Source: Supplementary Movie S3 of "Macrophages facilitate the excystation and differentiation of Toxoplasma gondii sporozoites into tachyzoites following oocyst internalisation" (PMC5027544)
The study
The authors put oocysts of the parasite Toxoplasma gondii together with mouse macrophage-like RAW 264.7 cells in culture, and use live imaging, micropipettes and fixed samples to examine what happens between the two. Oocysts are ovoid, about 11 × 13 µm, with a robust wall; a sporulated one contains two sporocysts (about 6 × 8 µm), each with four sporozoites.

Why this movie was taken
It is part of the basic description of early encounters between untreated macrophages and native oocysts (not bleach-treated), added at about 1:1. Single panel, transmitted light (the text says phase contrast), 20x objective, 37 °C, no fluorescent marker. The larger cells are macrophages. Yellow arrowheads were added by the authors to mark oocysts they followed. One frame every 2 min; the printed clock gives minutes after oocysts were added and runs from 16 to 68 min. By 16 min most oocysts had settled into the macrophages' focal plane. Scale bar 10 µm.

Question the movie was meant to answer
How do a macrophage and the oocysts near it behave toward each other over this period?

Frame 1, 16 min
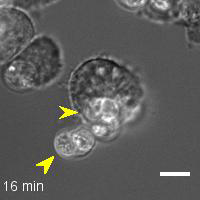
A RAW 264.7 macrophage is meeting *Toxoplasma* oocysts, the environmentally resistant stage of the parasite. Each oocyst is a walled, non-motile package whose sporozoites lie behind two barriers, the oocyst wall and the sporocyst wall, so any movement toward or into the cell has to come from the macrophage or from drift. Macrophages normally take up particles by binding them through surface receptors, then pushing actin-driven membrane around them and closing it into a phagosome. An 11 × 13 µm oocyst is a demanding target, since the cell must supply enough membrane to cover something about half its own width. The movie asks whether an untreated macrophage can capture and engulf such a particle, and whether the oocyst survives the handling.

At 16 min contact is already made. The macrophage, about 24 µm across, has one marked oocyst sunk into its lower margin, with rounded sporocyst profiles overlapping the cytoplasm. Next to it, another refractile body bulges from the cell edge, possibly a further oocyst. The second marked oocyst lies outside, touching that body, its wall smooth and both sporocysts distinct, so it appears intact. Transmitted light cannot say whether the upper oocyst is internalized, partly wrapped, or just lying against the cell; later movement should help decide.

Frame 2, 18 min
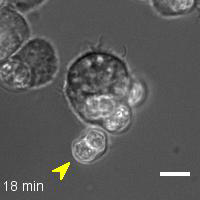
The macrophage is handling several particles at once, and its surface appears to carry them. In two minutes the marked outer oocyst has shifted about 5 µm and turned, so one sporocyst end now faces the cell and abuts its margin. The neighbouring body and a third refractile one have moved the same way around the periphery. Because oocysts cannot move themselves, this shared shift probably reflects adhesion to a cell that is turning or whose cortex is flowing, though drift or jostling could contribute.

The neighbouring body now looks like another oocyst, with two granular lobes. The upper oocyst hardly moves, and the cell edge now runs unbroken below it with dark cytoplasm between, which favours internalization, although an oocyst lying above or below the cell could look similar. Fine filopodia-like projections extend from the opposite side. No cup is visible around the outer oocyst, whose wall and sporocysts look intact, so this is contact, not yet engulfment.

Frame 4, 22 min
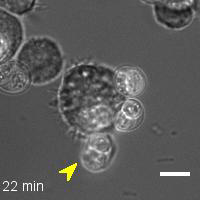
The macrophage now holds at least four oocysts, one apparently inside and three on its surface, and it keeps moving them around itself. As its body shifts roughly 4-5 µm, all three peripheral oocysts travel the same way around the margin, continuing the earlier trend. This strengthens the case for adhesion to a turning cell or flowing cortex, although jostling remains possible. The marked oocyst swings until its long axis points almost straight into the cell, one end pressed against the membrane. Short, ruffle-like projections now fringe the surface beside that contact, perhaps actin-driven probing, but no cup climbs the oocyst's sides.

The neighbouring body and the third body are now clearly walled oocysts bulging outside. Because the neighbour overlapped cytoplasm two minutes ago, overlap alone does not prove uptake. The inner oocyst has stayed within the cell outline as the cell moved, so internalization remains likely but unproven. The three peripheral walls still look intact.

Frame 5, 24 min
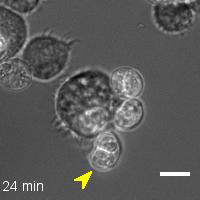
The macrophage keeps hold of its oocysts, but it no longer moves them as one set. The marked oocyst slides about 3 µm further along the margin, toward the niche between the cell and the neighbouring oocyst. That neighbour stays almost in place but rolls, so its sporocysts now overlap in view, and the third oocyst shifts only about 1 µm, roughly with the cell. A turning cell carrying everything rigidly would not do this, so local membrane pulling, loose contacts that allow rolling, or simple jostling now fit better than whole-cell rotation.

Narrow strips of cytoplasm reach between the cell and the peripheral oocysts, perhaps the membrane that anchors or tugs them, yet no cup rises around any of the three. The inner oocyst again travels with the cell body, which still favours uptake without proving it. The adjacent macrophage has extended a tapered projection, so probing is not limited to this cell. The peripheral walls and sporocysts remain intact.

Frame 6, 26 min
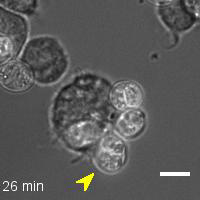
The macrophage is drawing its load into a tighter cluster and reshaping around it. The cell body lengthens by about 3 µm as its oocyst-containing end pushes out beside the marked oocyst, which shifts only about 1-2 µm. Contact therefore broadens mainly because the cell advances, probably by actin-driven protrusion. The third oocyst moves about 4 µm and the neighbour about 3 µm in the same direction, so most of this is shared travel along the margin; the third closes on the neighbour by only about 1 µm, and the neighbour on the marked oocyst by about 2 µm. Membrane pulling at the junctions could do this, though crowding could also pack them. The marked oocyst has rolled, blurring the line between its sporocysts.

The inner oocyst moves about 5 µm, further than the cell body, and the margin bulges around it with dark cytoplasm still beyond. This fits an enclosed particle being repositioned and strengthens the case for uptake. No cup encloses the peripheral oocysts, whose walls look intact. The adjacent macrophage has withdrawn its projection while a more distant one has extended a curved process, so these extensions are short-lived.

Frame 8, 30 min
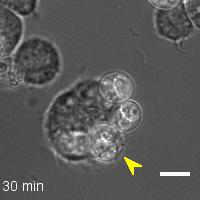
The macrophage brings the marked oocyst from its edge into a recess of its body, and may be starting to engulf it. Little happens to it until 28 min; the oocyst then moves about 3-4 µm inward within two minutes and sits beside the inner oocyst, with its cellward half overlapping the cytoplasm. The inner oocyst moves 2-3 µm the other way along the cell, toward the margin, while the two stay about 10 µm apart centre to centre, so the pair slide past each other rather than being carried together. This fits actin-driven membrane advancing around the marked oocyst while receptors hold it, though the cell could also be sliding over or under it.

A thin, irregular fringe now lies along the oocyst's outer side, near the neighbour. This is the first hint of a membrane flap reaching around it, but its continuity with the cell is unclear and closure is not shown. The neighbour also overlaps the cell more, while the third oocyst still bulges out. Sporocysts remain distinct, with no visible rupture. Filopodia-like projections persist below the inner oocyst.

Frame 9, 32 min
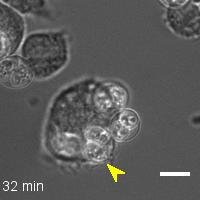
The macrophage now appears to be engulfing two oocysts at once, extending its outline over both. The ragged fringe on the marked oocyst's outer side has become a smoother, dark-edged rim that joins the cell's lower margin. That supports the earlier hint of a membrane flap, probably pushed around the wall by actin, though a seal cannot be seen. The marked and inner oocysts both move about 2 µm the same way, staying about 10 µm apart, so the marked one now travels as part of the cell's contents.

The third oocyst changes faster: bulging freely at 30 min, it shifts about 3-4 µm, and the cell's contour now seems to sweep over its outer face. Spreading over or under it could look similar.

The neighbour slides about 3 µm along the margin in nearly the same direction as the third, but still protrudes, its wall sharp nearly all round, so its greater overlap at 30 min did not lead to uptake. Contact alone therefore does not set the timing. Sporocysts remain distinct in the marked, third and neighbouring oocysts, with no rupture visible.

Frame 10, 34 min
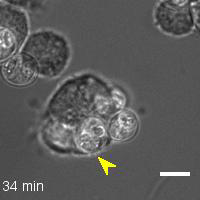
The macrophage carries the marked oocyst along as its oocyst-containing end pushes outward, and seems to cover more of it. The oocyst moves about 3 µm, but the cell's upper, lower and lateral margins shift about 2 µm the same way, so it gains little depth. What changes is its covering: a smooth margin now runs from below the inner oocyst past the marked one toward the neighbour, with dark material, probably cytoplasm, filling the wedge on its outer side. This strengthens the case for near-complete wrapping, though a sealed phagosome is still not shown. The inner oocyst moves about 4 µm in much the same direction as the marked one and distends its end of the cell, leaving a slight waist; the body is probably deforming to house both large, stiff particles.

The third oocyst hardly moves. The thick cell body now ends partway across it, and a thin dark rim covers the bulging outer half, so its engulfment is less certain than it looked at 32 min. The neighbour rolls in place but stays outside. Filopodia-like projections below the cell have largely disappeared, and the adjacent macrophage has rounded. The marked oocyst's wall and sporocysts look intact.

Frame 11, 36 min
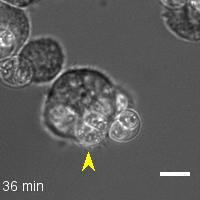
The macrophage rounds up and pulls its load back into one compact body, probably through cortical contraction. Its oocyst-containing end retracts about 5 µm, the waist seen at 34 min disappears, and the inner oocyst moves back with it by about 5 µm, still bordered by dark cytoplasm. This further supports uptake.

The marked oocyst moves only about 3 µm, no more than the cell margin beside it, so it gains little depth. It has turned, however, and its sporocysts now meet along a clear line. The dark margin fades at its flank and its outer face bulges, with fine, bristle-like projections replacing the dark wedge. Membrane may still be working around this face, so the near-complete wrapping proposed at 34 min is less certain, and no seal is visible.

The thick cell edge appears to cross the third oocyst between its two lobes, leaving the outer one under a thin veil, consistent with partial wrapping. The neighbour rolls in place, outside, with wall and sporocysts intact.

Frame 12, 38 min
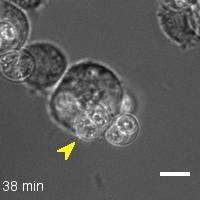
The macrophage seems to be restoring a smooth margin around the marked oocyst, consistent with slow, continuing wrapping. The bristle-like projections seen at 36 min have largely gone. A thin, smooth contour now curves along the oocyst's outer face, with faint parallel lines in the niche beside the neighbour. These are probably membrane layers pressed against the wall, though the oocyst wall itself could contribute one, and no seal is visible. The oocyst moves only about 1 µm while the cell body shifts 2-3 µm, so this phase changes its covering more than its depth.

The inner oocyst moves about 4-5 µm, staying behind an unbroken dark cortex, which again fits an enclosed particle repositioned within cytoplasm. The third oocyst does not advance: its outer part still bulges beneath the thin veil, moving with the cell edge and becoming less distinct, so partial wrapping remains the best reading. The neighbour rolls and slips about 1-2 µm but stays outside. The marked and neighbouring oocysts keep distinct sporocysts, with no visible rupture.

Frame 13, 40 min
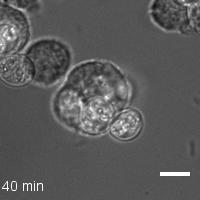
The macrophage now appears to have brought the marked oocyst almost wholly within its outline. A smooth, dark-edged margin runs around the oocyst's outer face and joins the cortex on both sides, where at 38 min there was only a faint contour. The oocyst moves about 3 µm inward, somewhat further than the cell body, and presses against the inner oocyst, which hardly shifts. This supports advancing, actin-driven membrane and late wrapping, but a closed phagosome still cannot be confirmed.

The cell margin also seems to pass outside a pale body where the third oocyst bulged, about 5 µm further round the edge. This may be that oocyst being covered, but its wall and sporocysts are not resolved.

The neighbour moves about 2 µm with the cell and stays outside. Its sporocysts look merged, as do those of an oocyst beside the adjacent macrophage, so a focus change, perhaps with rolling, is likelier than damage; refocusing may also sharpen the new margin.

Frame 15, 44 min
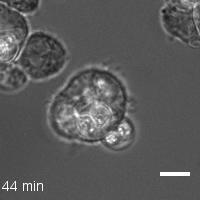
The macrophage now surrounds the marked oocyst with cytoplasm on all sides, the best evidence so far of complete uptake. At 40 min the oocyst pressed against the lower margin; now a continuous dark cortex, with 1-2 µm of cytoplasm inside it, separates the oocyst from the medium and the neighbour. The oocyst shifts only about 2 µm, roughly with the cell, so membrane and cytoplasm have probably closed around it. Its two sporocysts remain distinct, divided by a curved line, with no sign of rupture. Refocusing darkens the cell edges, so closure is still inferred.

The pale patch where the third oocyst was being covered lies behind a thick dark margin at 42 min, then fades by 44 min. The brightest granule in that part of the cytoplasm was already there at 42 min, so it cannot be taken for this oocyst moving inward. With no wall resolved, the third oocyst could be enclosed or could lie above or below the focal plane against the cell.

The neighbour moves about 4 µm, keeping its contact and staying outside. Its sporocysts separate again, supporting rolling or focus over damage at 40 min. Fine projections reappear on the cell surface, so probing probably continues despite the load.

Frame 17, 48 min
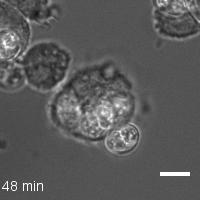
The macrophage keeps its cargo inside and goes back to vigorous surface activity. By 46 min it throws a ragged sheet about 7 µm beyond its former edge, on the side near the neighbouring oocyst. By 48 min most of this has withdrawn, leaving a smoother margin. That speed fits actin-driven ruffling, so engulfing several large particles has not exhausted its protrusive capacity. At the cell's opposite edge a refractile spot that lay just inside the surface at 46 min widens into a pale, rounded profile rimmed by dark ridges, perhaps a vacuole or macropinosome rather than a bleb.

The marked oocyst moves only about 1-2 µm and keeps both sporocysts while this membrane comes and goes, which supports uptake. Two rounded lobes appear at 46 min where the third oocyst had faded from view, and by 48 min the outer one lies 2-3 µm nearer the margin, still behind the cell edge. This fits an oocyst beneath a cover of membrane, though one lying over or under the cell would look alike and its wall remains unclear.

The neighbour stays attached but outside, apparently intact, despite the ruffling beside it. The adjacent macrophage advances about 4 µm, nearly closing the gap between the cells.

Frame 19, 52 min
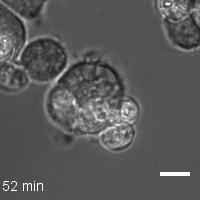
The macrophage ruffles again, then rounds up, and its edge uncovers the third oocyst. At 50 min its upper and lower margins are ragged, and the edge beside the neighbour has already pulled back about 3 µm, so that one lobe of the third oocyst bulges out there. By 52 min the ragged margins have smoothed into a thick, dark cortex, with only a small tuft remaining on top, and the lobe stands out 1-2 µm further. It is about 5-6 µm across, close to the size of a sporocyst, and its granular partner lobe stays over the cytoplasm. A thin outer contour still follows the bulge, either membrane or the oocyst's own wall. Exposure begins while the cell is still ruffling, so retraction of a loose cover is as likely a cause as contraction during rounding. Membrane around this oocyst was probably never sealed, or the cell may only have lain over or under it.

The marked and inner oocysts move about 2 µm with the cell body and stay inside its outline, which favours true uptake. The neighbour rolls, blurring its sporocysts, but stays attached outside. No wall is visibly ruptured.

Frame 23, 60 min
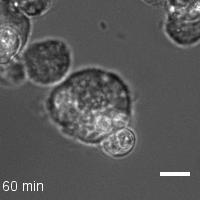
The macrophage's edge comes back over the third oocyst that was slipping out at 52 min, so its coverage can change in both directions while contact lasts. The exposed lobe still bulges at 54 min, then moves closer to the cell. At 58 min a thin curved contour, either membrane or the oocyst's own wall, joins the cell edge around it. By 60 min the edge has advanced about 2-3 µm and the lobe lies within the cell outline, having moved about 4-5 µm overall. This fits renewed actin-driven wrapping of an oocyst that was still attached, but the cell spreading over or under it would give the same outline. The rim outside it remains much thinner than the cortex elsewhere, so closure is unproven and it could slip again.

The cell otherwise becomes rounder and smoother, with only brief fine projections at 56 min. The inner and marked oocysts stay inside, though their outlines blur among granular cytoplasm, so their wall integrity can no longer be judged. The neighbour moves about 2 µm with the cell and rolls, its two sporocysts clear again at 60 min, yet it still has not been engulfed.

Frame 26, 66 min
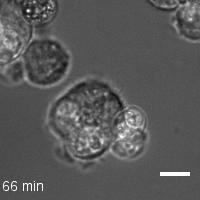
The macrophage uncovers the third oocyst again, so the covering at 60 min was temporary and probably never sealed. The thin rim still holds at 62 min. One lobe then bulges out by 64 min, and by 66 min much of the oocyst lies outside, having moved about 4-5 µm outward while the cell edge beside it retracts about 2-3 µm. Its whole wall is now a sharp ring that still overlaps the cell edge, while the neighbour, sharp at 64 min, has blurred, so the two have probably changed height and the third oocyst may be riding over or under the cell margin. Retraction of the cell edge or crowding by the other cargo could shift an open-sided particle like this, but active release cannot be excluded. Its smooth wall and compact sporocysts look intact, so it seems to have survived repeated covering, though a thin membrane veil may remain.

The whole cell also shifts about 4-5 µm away from the adjacent macrophage, reopening the gap, and puts out new irregular flaps on its leading side. The inner and marked oocysts travel with it behind dark cortex, which supports their retention. The neighbour stays attached outside, now pressed against the exposed oocyst.

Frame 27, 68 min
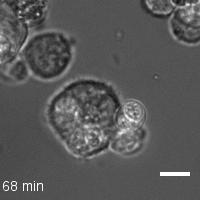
The macrophage withdraws the flaps it extended at 66 min and rounds into a compact body with a smooth margin. This fits actin protrusions collapsing, perhaps while the cortex contracts, and the flaps did not start sustained migration, since the body now shifts only about 1 µm. The gap to the adjacent macrophage widens by about 2 µm, mainly because that cell moves away.

The third oocyst shifts about 2 µm along the margin but is not covered again. Its wall is smooth, one sporocyst is sharply outlined, and its inner end still overlaps the cell edge, so it is largely exposed yet still attached. The neighbour also holds on outside, having never been engulfed.

The inner and marked oocysts keep their places within the cell outline. The movie therefore ends with two oocysts probably internalized and two held at the surface, showing that adhesion need not lead to uptake within this hour and that coverage of an attached oocyst can come and go. No wall visibly breaks and no sporozoite is seen escaping, although phagosome closure and parasite viability remain untested here.

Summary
A RAW 264.7 macrophage captures walled, non-motile *Toxoplasma* oocysts by adhesion, then reshapes its surface around them, probably by actin-driven protrusion. At 16 min one oocyst already lies largely within its outline, and by 18 min cytoplasm borders its outer side. By 22 min three more are attached outside and roll or shift along its margin. The marked oocyst stays peripheral until 28 min and moves 3-4 µm into a recess by 30 min. After that it mostly travels with the cell while a rim grows around it from 32 to 40 min, with a setback at 36 min, and cytoplasm appears to surround it by 44 min. Entry therefore took about 12-16 min. The third oocyst is partly covered from about 32 min, bulges out by 50 min, is covered again by 60 min and is largely exposed by 66 min. The neighbour stays attached outside throughout. The cell ruffles at 46-50 min, so a heavy load does not abolish protrusion. It ends rounded at 68 min, with two oocysts probably inside and two attached. No wall visibly breaks.

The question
The macrophage binds, moves and engulfs oocysts, while the oocysts behave as passive particles. The movie answers the question partly. The clearest evidence is the marked oocyst: outside at 16 and 26 min, recessed at 30 min, and within the cell outline from 44 to 68 min, moving with the cell. The authors mark each oocyst until they judge it internalized, which is before 18 min for the first and by 40 min for the marked one, and they count the other two as attached at the surface throughout. In later work with the same cells, internalization began a median of 15.5 min after contact, and 13 of the 42 uptakes that began were unfinished at 240 min (PMC7248298), so the two surface oocysts may be slow rather than refused. In that work blocking actin polymerization prevented uptake while blocking myosin II did not, so the rounding and retraction seen here need not drive entry. Transmitted light in one plane cannot prove that a phagosome closed, and one main cell cannot give frequencies. Parasite viability is not tested.

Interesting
1. The third oocyst is covered and uncovered twice (32-66 min). Its membrane cup may never seal, or the cell may only slide over or under an oocyst held at its surface. I am fairly sure the outline reverses, not why. Protrusions that roll over a particle and retract are known for complement-receptor uptake in other macrophages (PMC7948798). Live 3D imaging with membrane and F-actin reporters, plus antibody accessible only to exposed wall, would show whether a cup forms and stays open.

2. The cell keeps two oocysts but does not keep two more within the hour. Wrapping one takes roughly 430 µm² of membrane, about a quarter of the smooth surface of a 24 µm sphere, so membrane reserve or space may limit uptake. Later ruffling argues against simple exhaustion, so this is a guess. Varying oocyst load and measuring membrane capacitance or exocytosis would test it.

3. The neighbour rolls yet stays attached for 52 min. Its bonds may be dense enough to hold but too weak or patchy to trigger a cup. Attachment is clear, the mechanism speculative. Several lectin receptors, including Dectin-1, bind the oocyst wall (PMC8546727); which act here is unknown. Micropipette detachment forces, receptor blocking and opsonized oocysts would distinguish weak adhesion from missing signalling.

